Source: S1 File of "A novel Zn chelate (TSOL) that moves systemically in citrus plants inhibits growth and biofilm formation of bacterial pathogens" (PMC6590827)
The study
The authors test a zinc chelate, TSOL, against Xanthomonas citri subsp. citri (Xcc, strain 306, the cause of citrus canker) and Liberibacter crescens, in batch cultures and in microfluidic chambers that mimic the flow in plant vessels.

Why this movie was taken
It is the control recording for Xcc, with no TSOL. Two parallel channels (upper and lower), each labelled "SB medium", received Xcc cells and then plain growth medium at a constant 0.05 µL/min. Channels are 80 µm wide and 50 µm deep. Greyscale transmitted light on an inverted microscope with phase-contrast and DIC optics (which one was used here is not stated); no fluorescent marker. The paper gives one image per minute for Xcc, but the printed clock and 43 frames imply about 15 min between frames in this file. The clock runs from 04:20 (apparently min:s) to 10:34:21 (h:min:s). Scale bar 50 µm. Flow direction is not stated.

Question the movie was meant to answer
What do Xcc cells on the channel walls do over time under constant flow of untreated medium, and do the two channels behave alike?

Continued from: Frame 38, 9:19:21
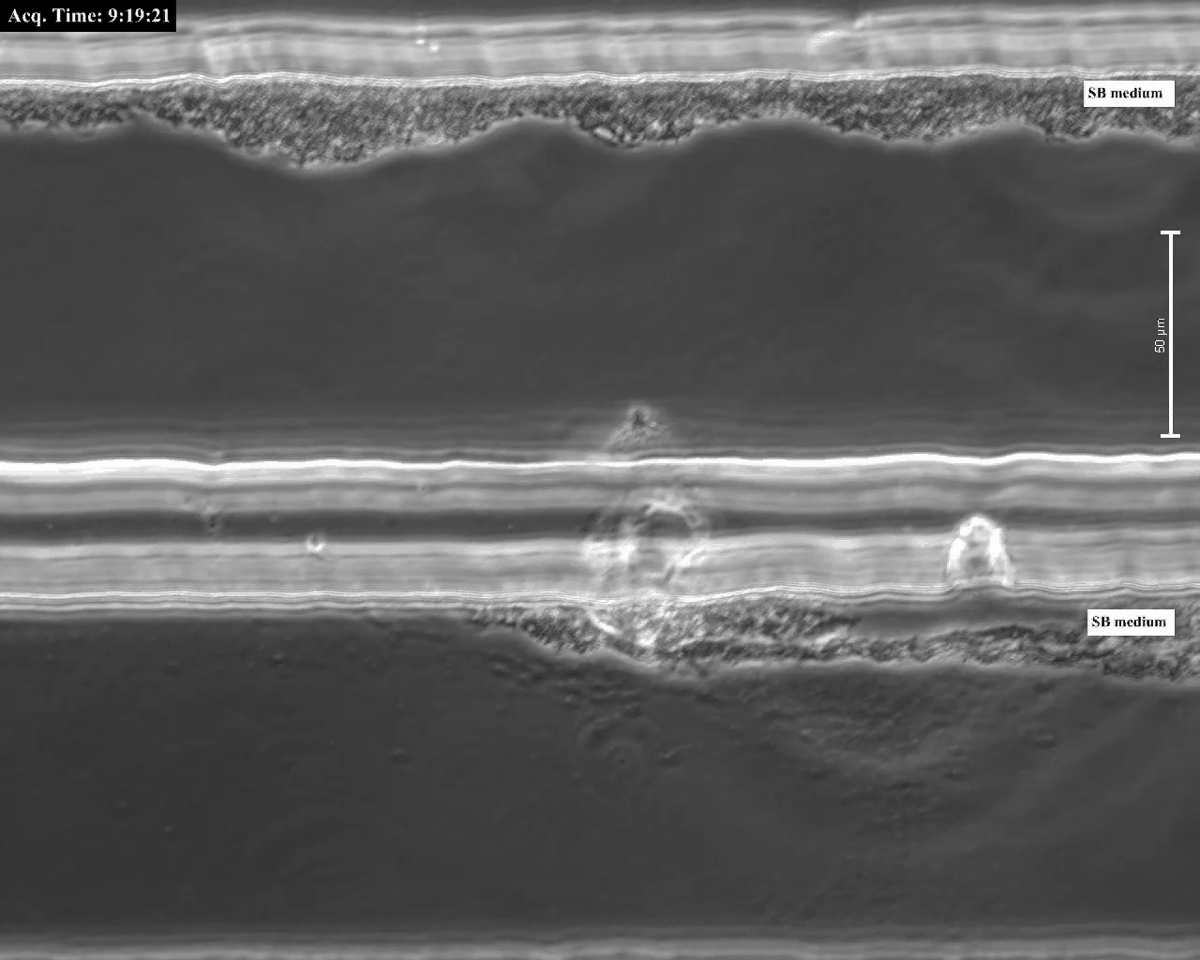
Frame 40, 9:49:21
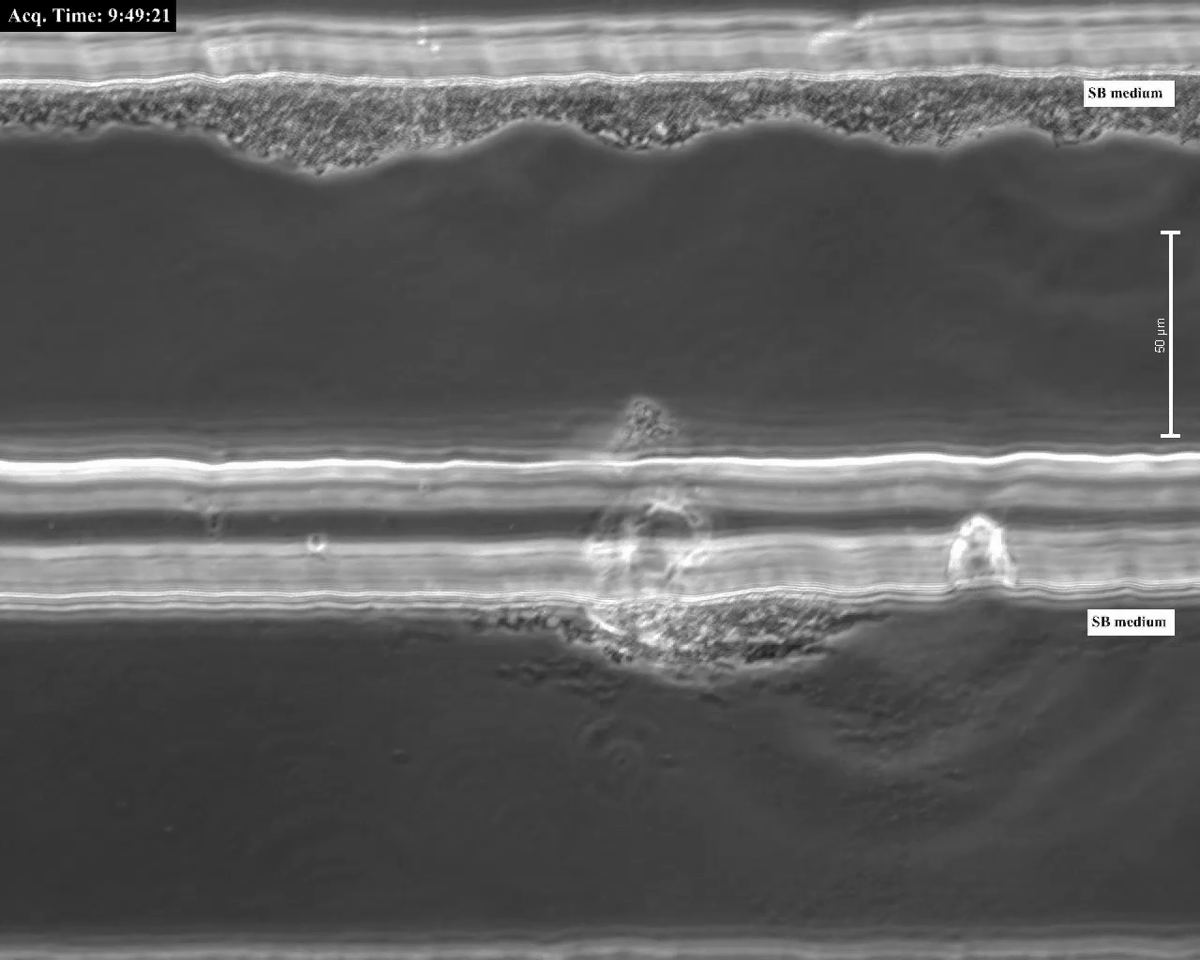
The lower-channel Xcc biofilm fails and sloughs for a second time, at the stretched stage suspected in the last note. For 15 minutes the band holds while its cells shift roughly 6–8 µm downstream, no faster than before, so no further acceleration is seen 15 minutes before the break. By the next frame the band and the tethered mass are gone, leaving at least 75–80 µm of wall bare, much of which had already peeled free. The break lies near where the band joined the anchored stub, so cell–cell and matrix bonds probably gave way there before the stub's wall adhesion did. The upper channel loses nothing visible, so local overload explains this release without a shared flow disturbance.

The stub keeps its place and depth but is now a rounder mound with a pointed downstream end. Recoil of the torn band could have helped shape that end. Its upstream fringe thins, so some cells there were lost or drawn in. Cells on the floor or roof persist.

In the upper channel, the layer's deepest bulge gains 1–2 µm and skews slightly downstream. The opposite clump rises about 2 µm at an even pace, by division, capture or both.

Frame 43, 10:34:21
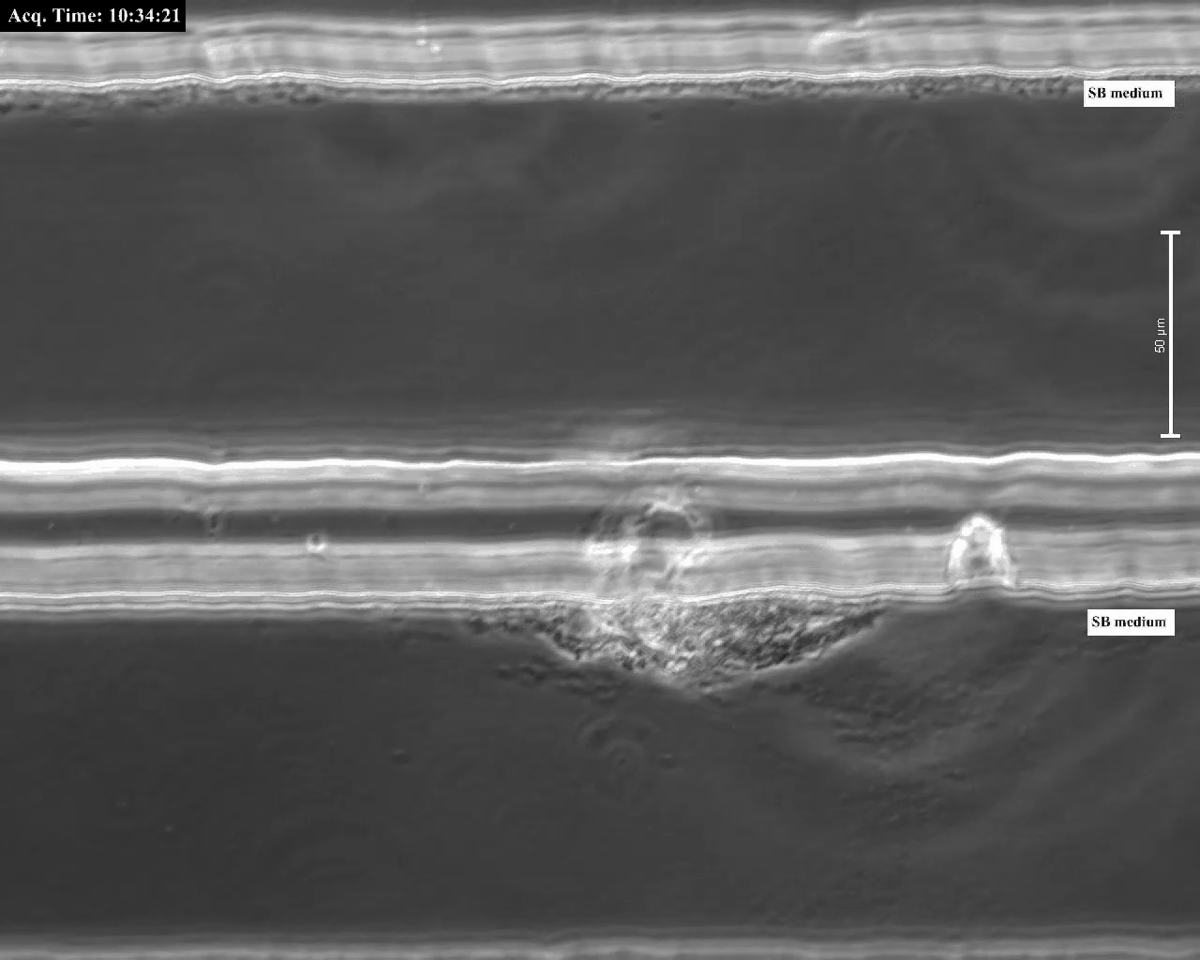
The upper-channel Xcc biofilm, the steadiest population so far, sloughs almost whole across the view, and the clump opposite goes with it. For 30 minutes the layer keeps growing, from about 24 to 26 µm at its deepest bulge, whose tip creeps about 2 µm, then about 5 µm downstream while the clump leans the same way. Displacement grows with distance from the wall: outer cells at the tip move several micrometres in the second 15 minutes, while those against the wall hardly move. By the next frame only a film about 3–5 µm deep remains, roughly a fifth of the former average depth. The layer therefore probably broke within its matrix, above a wall-bound base: its anchorage was firm, but its upper cells were less securely held.

Simultaneous loss from opposite walls suggests a channel-wide event, such as a flow surge, a bubble or a detached mass arriving from upstream, though none is caught in a frame. Active matrix breakdown could have weakened it; cell signalling controls biofilm dispersal in Xanthomonas campestris (PMC4504480). The lower channel was spared; its stub fills out by about 1–2 µm, probably by division.

Both channels thus show growth, creep and sloughing without zinc, mostly on separate schedules, and surviving cells could reseed the upper wall.

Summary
Xcc cells hold a wall under flow as a cohesive biofilm that grows, deforms and sheds, probably by division within a matrix (unlabelled, so inferred). Both channels start colonised and unequal (04:20). In the lower channel, a mound deepens to about 35 µm by 3:34, slides downstream, stretches its tail and leaves the view by 4:04. An anchored stub rebuilds by 5:34, fuses with its neighbours by 6:49, and is drawn out until a second release by 9:49. The stub again survives and is rounded and thickening at 10:34. In the upper channel, the main layer grows without a visible setback from about 5 to 16 µm on average, doubling roughly every 5–6 h and reaching about 26 µm at its deepest. It then sloughs between the last two frames to a film of 3–5 µm. A cluster on its opposite wall grows, slides and is lost by 7:19; a later clump there, emerging from about 8:00, goes with the main layer. Shear probably drives the sliding and tearing, and survivors provide the base for regrowth.

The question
On untreated medium, wall-attached Xcc persist and accumulate, but not without losses: growth alternates with downstream creep and sudden sloughing, followed by regrowth in the lower channel. The channels share this repertoire but not its timing or form. The lower biofilm cycles twice (3:34, 5:34, 8:34, 10:34), while the upper layer grows for over 10 h before one large loss (8:34 versus 10:34). In the paper's second Xcc recording, the channel labelled as plain medium also sheds part of a mound twice and regrows. The movie answers the question clearly for visible biofilm behaviour, but only partly for mechanism and similarity. Division, capture and loss are not separated, one short stretch of each of two channels is seen, and viability is unmeasured. Loss of biofilm alone therefore cannot be taken as a zinc effect.

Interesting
1. *Lasting anchor sites.* The lower stub survives both releases, and the upper clump arises where the earlier cluster was lost, out of a haze present from 04:20 to 10:34. The haze could be hidden cells or a wall feature. The two sites face each other across the same ring-like feature in the dividing wall, so local adhesion or surface shape may favour them. Moderately sure for the stub, less for the clump. Test: focal stacks, wall profiling and adhesin mutants.

2. *Stretching before release.* Both large lower-channel losses follow sliding and thinning of a tethered band, suggesting a matrix that yields before breaking. Fairly sure of the sequence, less of the mechanics. Test: stepped flow with faster imaging, tracer beads and xanthan-deficient mutants.

3. *A retained base layer.* The upper layer loses its outer cells but keeps a wall film. Just before the loss, its outer cells move downstream while those against the wall hardly do, suggesting weaker cohesion above firm adhesion. Simultaneous loss from the opposite wall suggests a flow disturbance. In the second recording, a mound sheds its outer part around a frame in which its lumen abruptly brightens, but no such frame is caught here. Matrix degradation could contribute. Sure of the film and the graded movement, unsure of the cause. Test: pressure logging, matrix staining, and mutants in diffusible-signal-factor signalling or matrix-degrading enzymes.

